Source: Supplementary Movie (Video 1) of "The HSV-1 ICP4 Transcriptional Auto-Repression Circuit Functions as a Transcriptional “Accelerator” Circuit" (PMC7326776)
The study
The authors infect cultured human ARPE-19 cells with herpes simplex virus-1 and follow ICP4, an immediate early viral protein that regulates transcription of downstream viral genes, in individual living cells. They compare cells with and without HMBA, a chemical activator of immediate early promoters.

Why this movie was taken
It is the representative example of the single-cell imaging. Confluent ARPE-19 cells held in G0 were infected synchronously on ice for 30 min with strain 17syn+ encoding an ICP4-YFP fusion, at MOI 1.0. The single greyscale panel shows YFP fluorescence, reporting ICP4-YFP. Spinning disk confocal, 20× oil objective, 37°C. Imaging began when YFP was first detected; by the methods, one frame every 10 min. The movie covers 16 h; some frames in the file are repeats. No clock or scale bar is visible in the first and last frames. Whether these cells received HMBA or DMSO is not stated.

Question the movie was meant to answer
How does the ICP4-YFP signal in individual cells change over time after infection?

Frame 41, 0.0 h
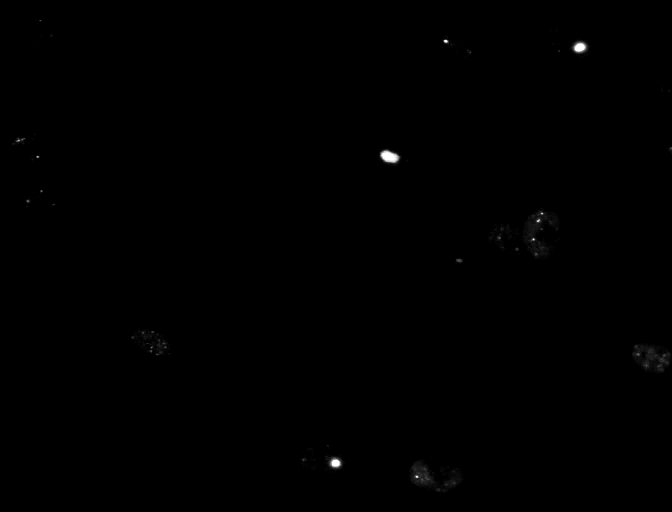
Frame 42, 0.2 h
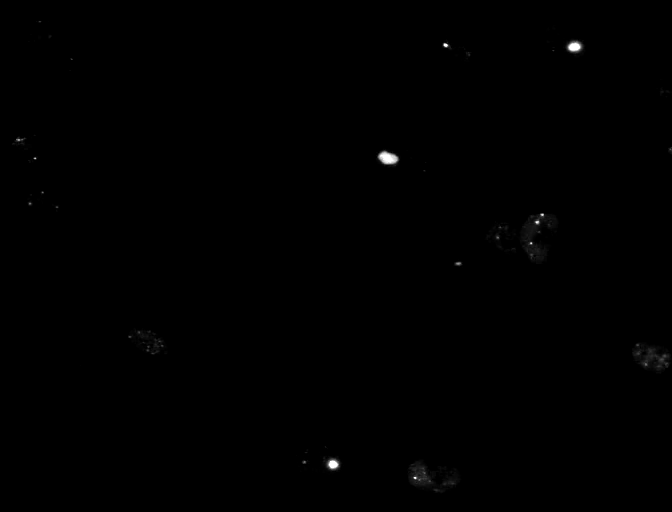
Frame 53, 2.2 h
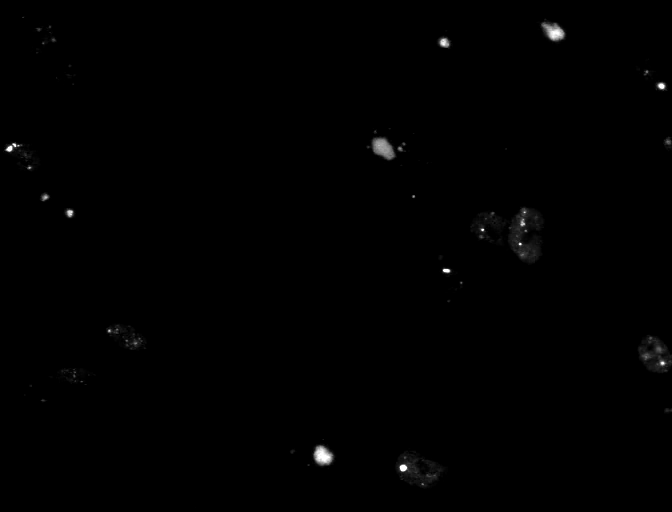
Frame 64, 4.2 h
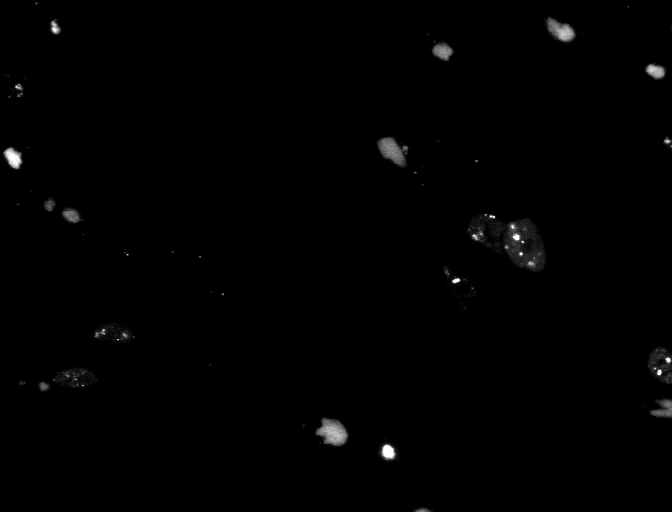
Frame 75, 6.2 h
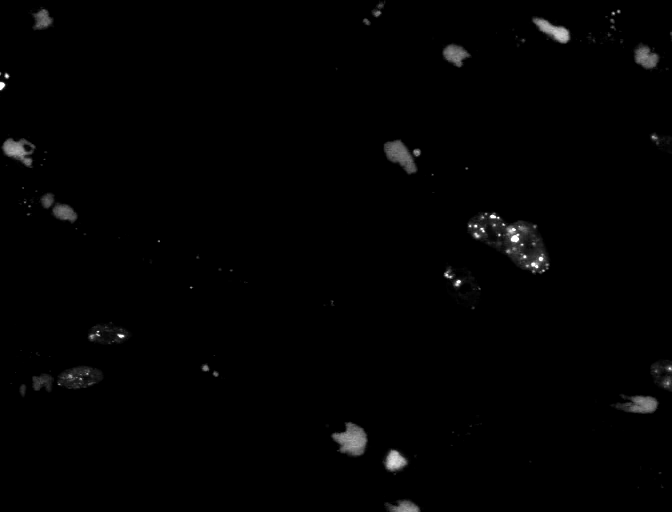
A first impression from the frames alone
ICP4-rich speckled nuclei stall for hours while dimmer late nuclei convert quickly. Seen: these nuclei hold many foci and, in most, a diffuse pool, from early in the movie until about 12-14 h. Dim nuclei first seen after 8 h form broad patches within one to two hours. Established: ICP4 is required for early and late transcription, so more ICP4 might be expected to speed progress. Inference: a later step limits conversion, such as replication proteins, nucleotide supply in G0 cells, defective genomes or host repression. Visible free ICP4 may mark a nucleus that lacks replicating DNA to bind it.

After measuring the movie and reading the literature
Some speckled infected nuclei wait far longer
In one movie, 5 or 6 of 28 tracked herpes-infected nuclei stayed speckled with the viral regulator ICP4 several times longer than their neighbours before forming broad patches, although they already held about as much ICP4 as the others had when they changed.

Whether ICP4 controls replication, or what holds these nuclei back, cannot be tested here: there is one colour, one movie, no viral DNA or ICP8 label, and unstated treatment. Several tests also went against the simple reading, so I give them first. A blind rule based on diffuse area at matched ICP4 did not predict slow conversion (p=0.30). Across nuclei, a faster early rise in ICP4 went with earlier conversion (rho -0.55; -0.44, p=0.049, among non-speckled nuclei), which is the first reader's own refuter. The excess of ICP4 in waiting nuclei disappears with a smaller measuring circle (p=0.016 to 0.18).

What remains is a real difference in delay. Of 28 usable nuclei, 6 were called speckled by eye: two on the left, one below the bright pair, the pair itself, and a late dim one on the right. Three of these met the patch rule, after 55-79 frames; three had not by the end (48+, 82+ and 109+). Of 22 others, 20 converted in 11-47 frames. Allowing for unfinished nuclei gives p=0.001; dropping the late nucleus and counting the touching pair as one still gives p=0.007; all five thresholds agree. The late nucleus is fast at two settings, so the firm count is 5 of 28. At about 10 min per frame the waits are roughly 8-18 h. Counted from 6,000 units they last at least 39 frames, against 2-34. Because the group was picked with its fate visible, these p-values are descriptive.

The contrast with late nuclei is partly right. Most late nuclei convert quickly, but one stalls at most settings and two are unfinished. Once that is allowed for, late and early non-speckled nuclei do not differ clearly (p=0.089). Three early speckled or diffuse nuclei convert in 21-47 frames. The stalled nuclei may be the tail of a continuum.

In the two nuclei I followed numerically, the haze shrinks as patches grow while total signal rises, as if patches draw it in. Haze did not predict who would stall.

My reading is modest: in this minority, ICP4 at the level where neighbours convert is not sufficient, and something else delays the change (about even odds that it is a later step). Dose, secondary infection, abortive infection and nuclear crowding remain open; confluent fibroblasts are reported to keep compartments unmerged.

The source paper plots only total ICP4 per cell (other figures). The nearest paper I opened, eLife 2019, reports variable progression with ICP4-YFP and ICP4-positive cells without compartments. Only the per-nucleus delay measurement is left as new.

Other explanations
1. Second-wave infection at higher local dose makes late nuclei fast. FOR: sampled onsets have a gap between frames 47 and 65; new late tiles lie within 3 tiles of older signal in 162 of 170 cases against 82% expected (weak because the field is crowded). AGAINST: with censoring, late and early non-speckled nuclei do not differ clearly (p=0.089; the p=0.016 of a check treated EE and GG as converted). Speckled are slower within the early wave. Contributor, about 0.45.

2. Low or slow viral expression simply sets the pace (dose, or genome number). FOR: early rise correlates with speed; published link of expression to genome number. AGAINST: early foci counts do not (rho -0.10, p=0.60); the wait persists after 6,000 a.u. About 0.3.

3. Nuclear crowding in confluent cells leaves compartments small and unmerged, so foci may already be compartments. FOR: published in fibroblasts. AGAINST: neighbours in the same sheet convert. About 0.3.

4. Abortive infection. FOR: diffuse ICP4 without compartments is published; A and E never met the rule in 5 and 3 of 5 settings. AGAINST: C, P1 and P2 convert. About 0.2.

5. Selection and measurement: speckled label is partly circular with slowness; blind appearance rule fails. This may be one tail of a continuum (F2 47, GG 40+) rather than a class. About 0.35.

6. HMBA or DMSO: treatment not stated, untestable.

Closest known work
NEAREST: PMC6570482 (eLife 2019; passages opened). Same: time-lapse of the same type of ICP4-YFP strain 17 virus; diffuse ICP4, then foci/compartments; 'high degree of variability' in timing and in rate of progression; ICP4+ cells with diffuse ICP4 read as aborted before compartments. Differs: fibroblasts; in the passages read, no per-nucleus delay against ICP4 amount. Left as new: only that measurement, in 28 nuclei of one movie.

PMC10374626 (Nat Commun 2023; passages opened): fixed cells; infected cells without ICP8-positive compartments graded by ICP4/ICP27; ICP8-expressing cells without compartments; a secondary-infection class with high ICP4/ICP27 only.

PMC12262588 (bioRxiv 2025; passages opened): high confluence leaves several small compartments that do not coalesce; compared by condition, not between neighbours.

PMC8123221 (passages opened): live EYFP-ICP4 compartments fuse and grow; no stalled class in the passages read.

PMC5671993 (passages opened): onset varies by more than 3 h; higher MOI synchronizes onset; no G0/G1 effect on progression rate in Vero.

PMC5161387 (passages opened): expression correlates with number of genomes initiating.

PMC3694861 (abstract only): SAMHD1 restricts HSV-1 in non-dividing myeloid cells.

PMC126275: not available.

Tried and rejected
- Blind appearance rule (diffuse area at 8,000 a.u.): no prediction, p=0.30; early wave p=0.67.
- Diffuse intensity at matched total: no separation.
- Early foci number: no correlation.
- Excess ICP4 during the wait: present with the full circle (p=0.016), lost with the 0.7x circle (p=0.18).
- Late faster than early among non-speckled: not established once censored (p=0.089).
- Slow onset as whole cause: wait persists after 6,000 a.u..
- Spatial second-wave test: weak.
- Exact repeated frames: none.
- Excluded: D (leaves the field); Q, T, W (edge or overlapping tracks).
- Correction to my first draft: it named C as the nucleus converting in 22 frames at one setting; it is E (22 and 19). It also treated A, B, E, EE and GG as if their delays were complete.

